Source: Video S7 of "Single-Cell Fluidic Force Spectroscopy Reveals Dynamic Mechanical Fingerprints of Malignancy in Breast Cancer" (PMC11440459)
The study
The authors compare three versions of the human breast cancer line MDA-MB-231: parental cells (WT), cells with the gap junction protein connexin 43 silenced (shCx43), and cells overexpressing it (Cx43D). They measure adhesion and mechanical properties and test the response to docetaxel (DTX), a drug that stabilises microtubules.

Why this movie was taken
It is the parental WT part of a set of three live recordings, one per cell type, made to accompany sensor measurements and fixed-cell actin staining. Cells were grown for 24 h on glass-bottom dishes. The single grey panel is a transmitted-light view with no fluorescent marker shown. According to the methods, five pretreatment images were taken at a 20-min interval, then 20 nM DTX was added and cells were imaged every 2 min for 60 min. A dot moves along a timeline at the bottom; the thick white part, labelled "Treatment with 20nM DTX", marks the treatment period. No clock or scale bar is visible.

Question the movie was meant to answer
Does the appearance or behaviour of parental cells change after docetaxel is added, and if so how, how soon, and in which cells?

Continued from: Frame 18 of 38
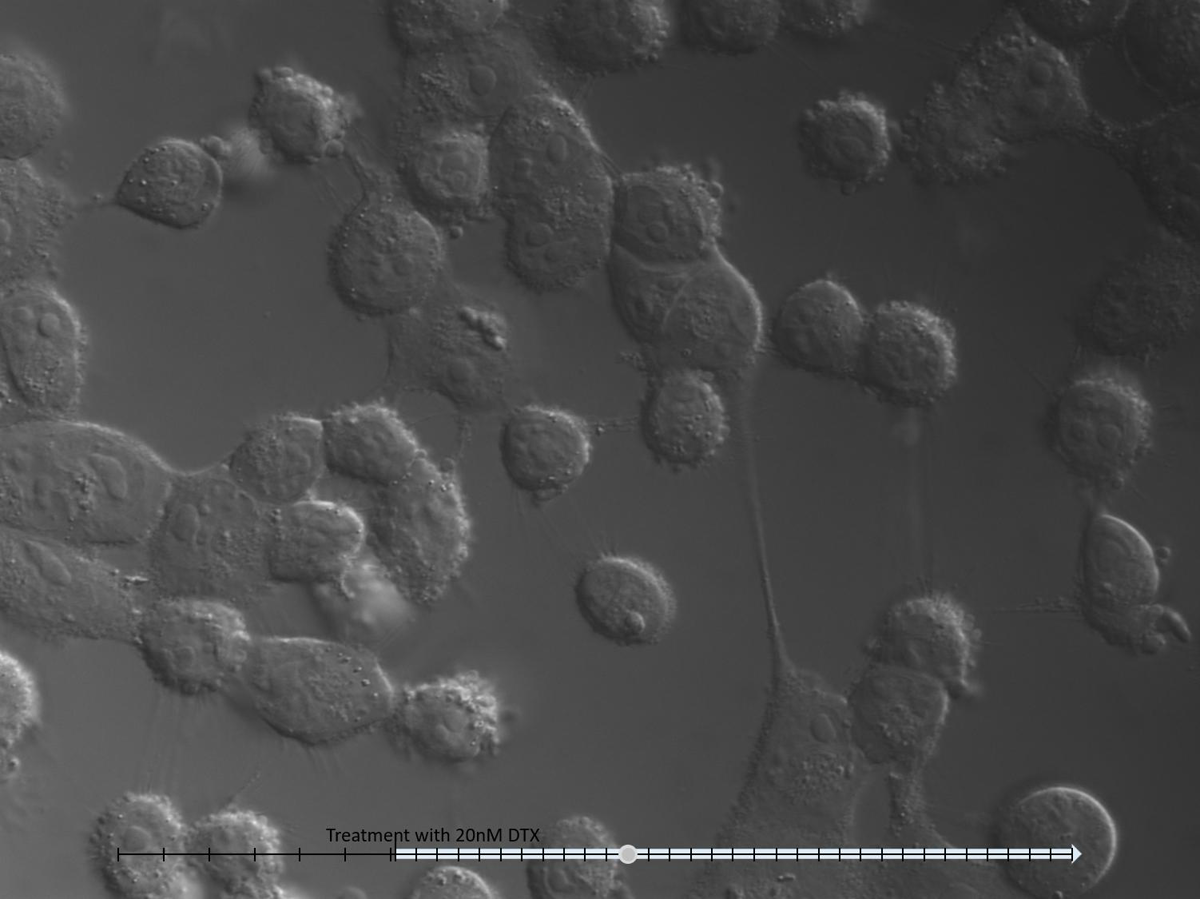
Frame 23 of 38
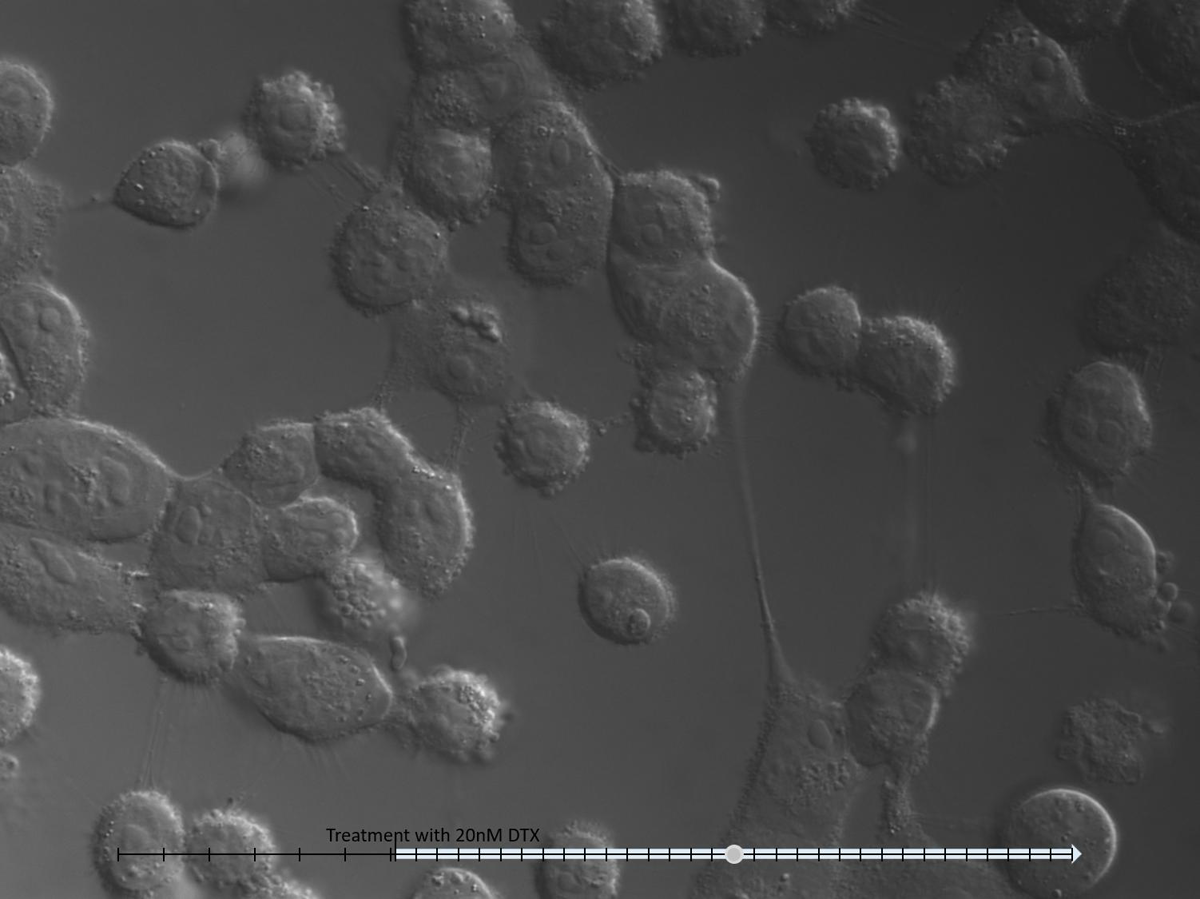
The parental cells have mostly finished collapsing and now hold a compact, finely rough shape over about 10 min, with fewer large blebs. The cell at the top of the central cluster loses most of its marginal bulges, and the isolated cell at right keeps an evenly knobbly rim. A cell that rounds has more membrane than it needs, so this texture probably includes small folds, microvilli and retraction fibre stubs above a contracted cortex.

Retraction continues slowly: the broad rough cell in the upper right group thickens and separates into a clearer outline, as does the curved pair bordering the left sheet. The blurred body beside the raised cell resolves into a bleb-covered mass, so it may be a rounded cell sitting high rather than a smooth dome. At right, the tethered cell still turns over blebs at its lower end, and a rough body, probably a detached cell or debris, settles nearby.

The long process persists. About 30 min into docetaxel, I see no separable drug effect.

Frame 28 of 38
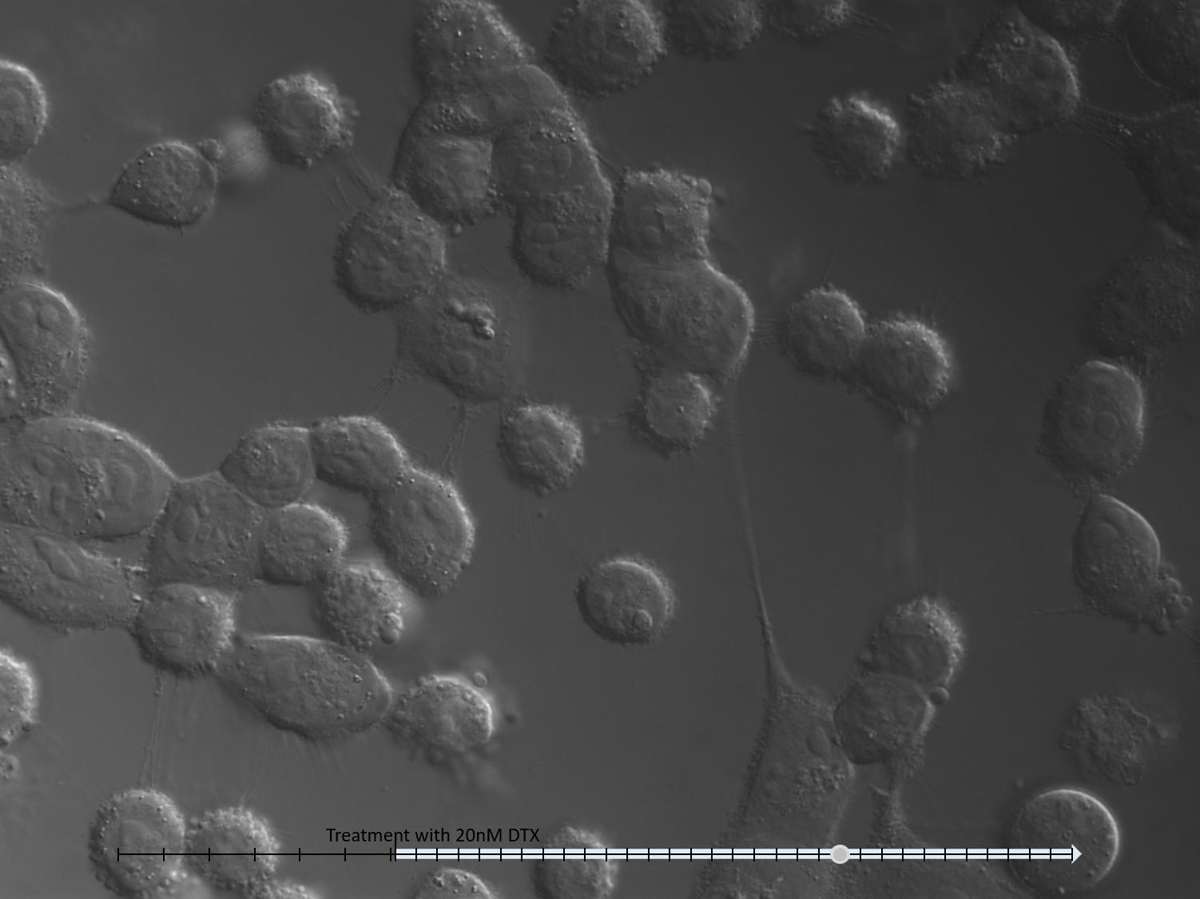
The parental cells are now contracting mostly at their remaining contacts, while the free cells barely change over about 10 min. In the left sheet, the once raised cell, which had become bean-shaped among its neighbours, draws into a sphere, and the curved pair beside it becomes two rounder bodies with a deeper notch between them. The pair right of the long process separates similarly. Cortical tension is probably shrinking these junctions once the cells lose their grip on the glass, but the attached faces persist.

The pear-derived cell stays the most active: large blebs swell at its lower margin, vanish within minutes, and others appear at its top. Small bodies now lie beside it, perhaps shed fragments, so its bleb cycle may no longer be fully reversible. The tethered cell at right, which re-expanded early in treatment, gathers its blebs into a knobbly cluster at its lower end.

The long process looks thinner near the upper cluster, though focus could contribute. Near 40 min of docetaxel, these changes still extend the pre-drug trend.

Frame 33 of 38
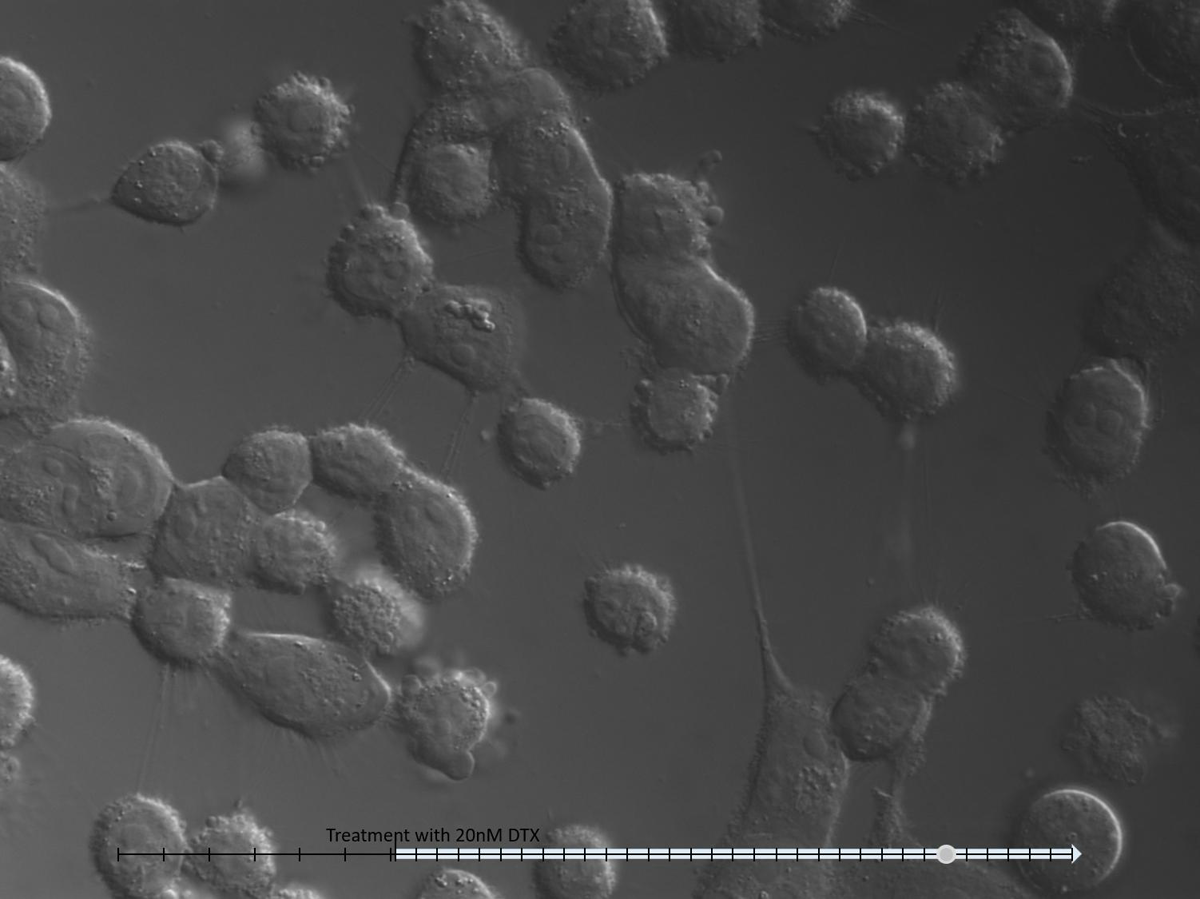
Rounded parental cells are still entering or re-entering the blebbing state one at a time over about 10 min, so the calm I described at frame 23 was only a partial lull. The once raised, bean-derived cell enclosed by the left sheet goes from a smooth sphere to a knobbly one; it was rough before the drug too, so this is a relapse. The central pair's lower cell, isolated in the gap left of the long process, becomes knobbly for the first time since it rounded. Rounding probably leaves surplus membrane and raises cortical pressure, which then lifts membrane off weak points in the actin cortex.

Blebs also enlarge on the top cell of the cluster above the long process and on the cell beside the granule-rich one, which itself draws in and leaves retraction fibres. In contrast, the tethered cell at right takes in most of its knobbly cluster and rounds as its neck comes away from the isolated cell above. The pear-derived cell pushes out new large blebs.

The broad left-sheet cells and long process hold. Near 50 min of docetaxel, cells are following a smooth-then-knobbly course already seen before the drug, so no separate effect is evident.

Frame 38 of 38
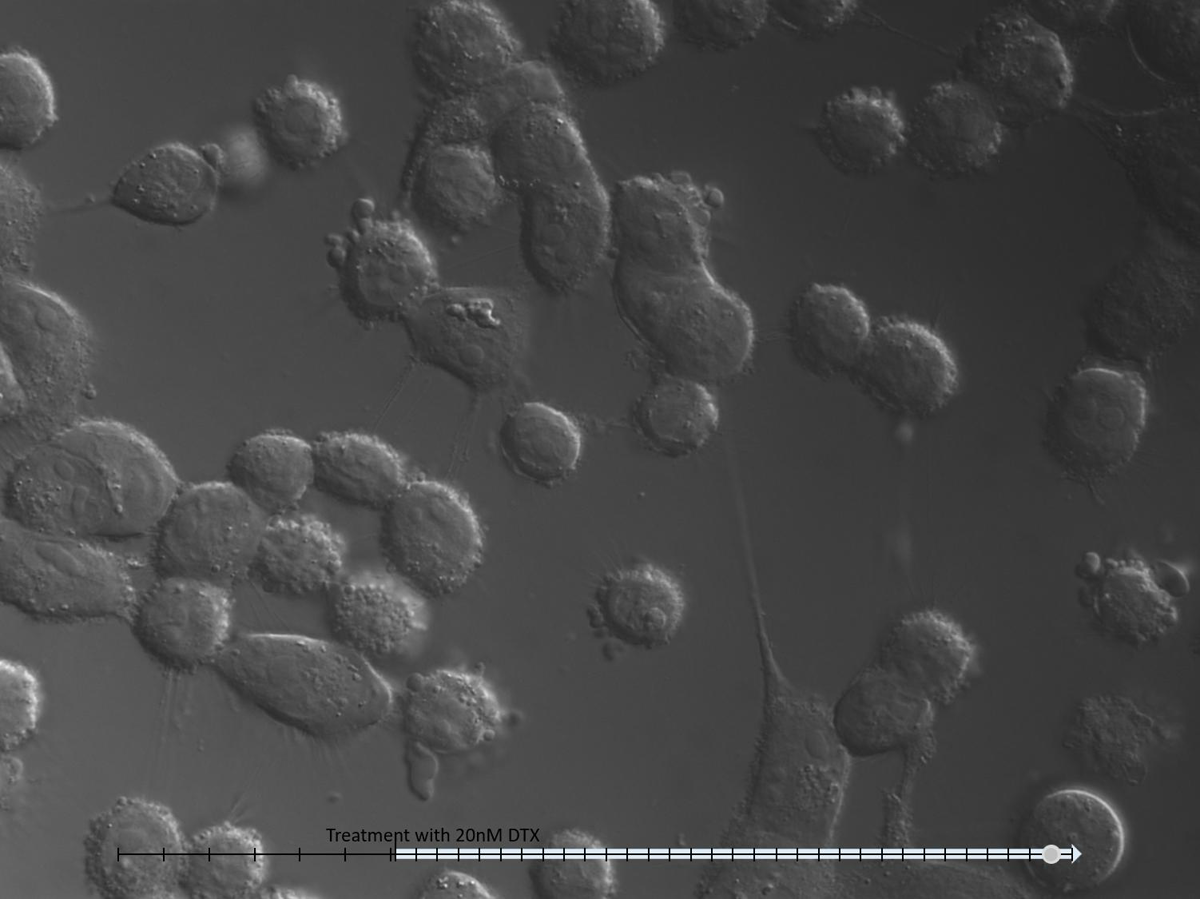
The tethered cell at right collapses a second time near the end of the hour. Freed from the cell above, it is a nearly smooth sphere at frame 34, roughens by frame 35 and erupts in large blebs by frame 36, which remain around a smaller, rough body at frame 38. This is the same cell that rounded, blebbed and shrank before docetaxel (frames 3–6) and then re-expanded, so one cell shows the same response with and without the drug. Its recovery shows that the first collapse was not final; whether this one is fatal, the movie cannot say. Losing its last firm anchor may have let cortical tension round it up and burst the membrane off the cortex, though that is a guess.

The cell beside the granule-rich one builds a growing bleb cluster, and the pear-derived cell pushes out a tongue-like bulge. Meanwhile, the lowest cell of the cluster above the long process smooths, so some blebbing still reverses. In the left sheet, the angular cell rounds and opens gaps from its neighbours, as tension probably shrinks their contacts. The long process holds.

Near 60 min of docetaxel, this smooth-then-blebbing course matches the pre-drug one. Without an untreated control, I cannot assign an onset or a responding subset to the drug.

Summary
Parental cells spread when adhesion and protrusion balance actomyosin tension. Here that balance shifts toward contraction, probably from a shared stress. Frame 1 shows mostly flat cells in a loose sheet. Before the drug (frames 1–6, about 100 min by the timeline), many cells retract, leave retraction fibres and round up, and several bleb or shrink. Treatment begins at frame 7.

By about 11 min of treatment (frame 13), retraction reaches the lower left sheet, while some shrunken cells smooth or re-expand. By about 30 min (frame 23), most free cells are compact with finely rough surfaces, probably because rounding leaves surplus membrane. From about 40 to 60 min (frames 28–38), clustered cells round against their neighbours, while individual cells bleb at different times. The tethered cell at right collapses for a second time between frames 34 and 36. A few cells remain elongated or spread, and I see no division.

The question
The movie answers this partly. Parental cells do change after docetaxel: retraction spreads through the sheet (frames 8–28) and smooth cells become knobbly or bleb (frames 28–38). The same kinds of change come before it (frames 1–6), so neither is specific to the drug. Timing is less clear. Covered area falls by roughly 12% in the first 20 min of treatment and more slowly afterwards; it had already fallen by nearly a fifth over about 40 min before the drug (frames 1–3). A focus change makes the pace just before treatment uncertain. In the companion shCx43 recording, retraction clearly quickens after drug addition, and the Cx43D sheet also opens mainly then. A drug contribution is plausible: 10 µM paclitaxel makes MDA-MB-231 cells round and bleb quickly, and in HT1080 cells 100 nM docetaxel activates RhoA increasingly over about 90 min (PMC13751295). But drug addition coincides with the switch from 20-min to 2-min imaging and with medium handling, so I cannot assign an onset. Free cells tend to round early, enclosed left-sheet cells later; no drug-responding group stands out. A vehicle control imaged identically is needed.

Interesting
Severe blebbing can reverse. The cell near the right edge shrinks under blebs at frame 4, re-expands with a clear nucleus by frame 13, and collapses again at frame 36. The central pair's upper cell is shrunken at frame 6 and a smooth sphere at frame 38. I am confident of the shape changes but not of survival. Caspase and membrane-integrity reporters, with ROCK or myosin II inhibition, would separate contractile blebbing from apoptosis.

Cells in the left sheet round later than many isolated cells and keep attached faces. Contacts may share tension or sustain spreading, though local adhesion or density could explain it. I am moderately sure of the pattern. Traction imaging, junction labelling and sparse versus dense plating would test it, with the connexin variants compared.

The long process survives while nearby cells round, although its upper part becomes faint, at least partly from focus. It may be supported by microtubules or strong end adhesions; the mechanism is a guess. Live tubulin and actin labelling, laser cutting and low-dose nocodazole would show what holds it.

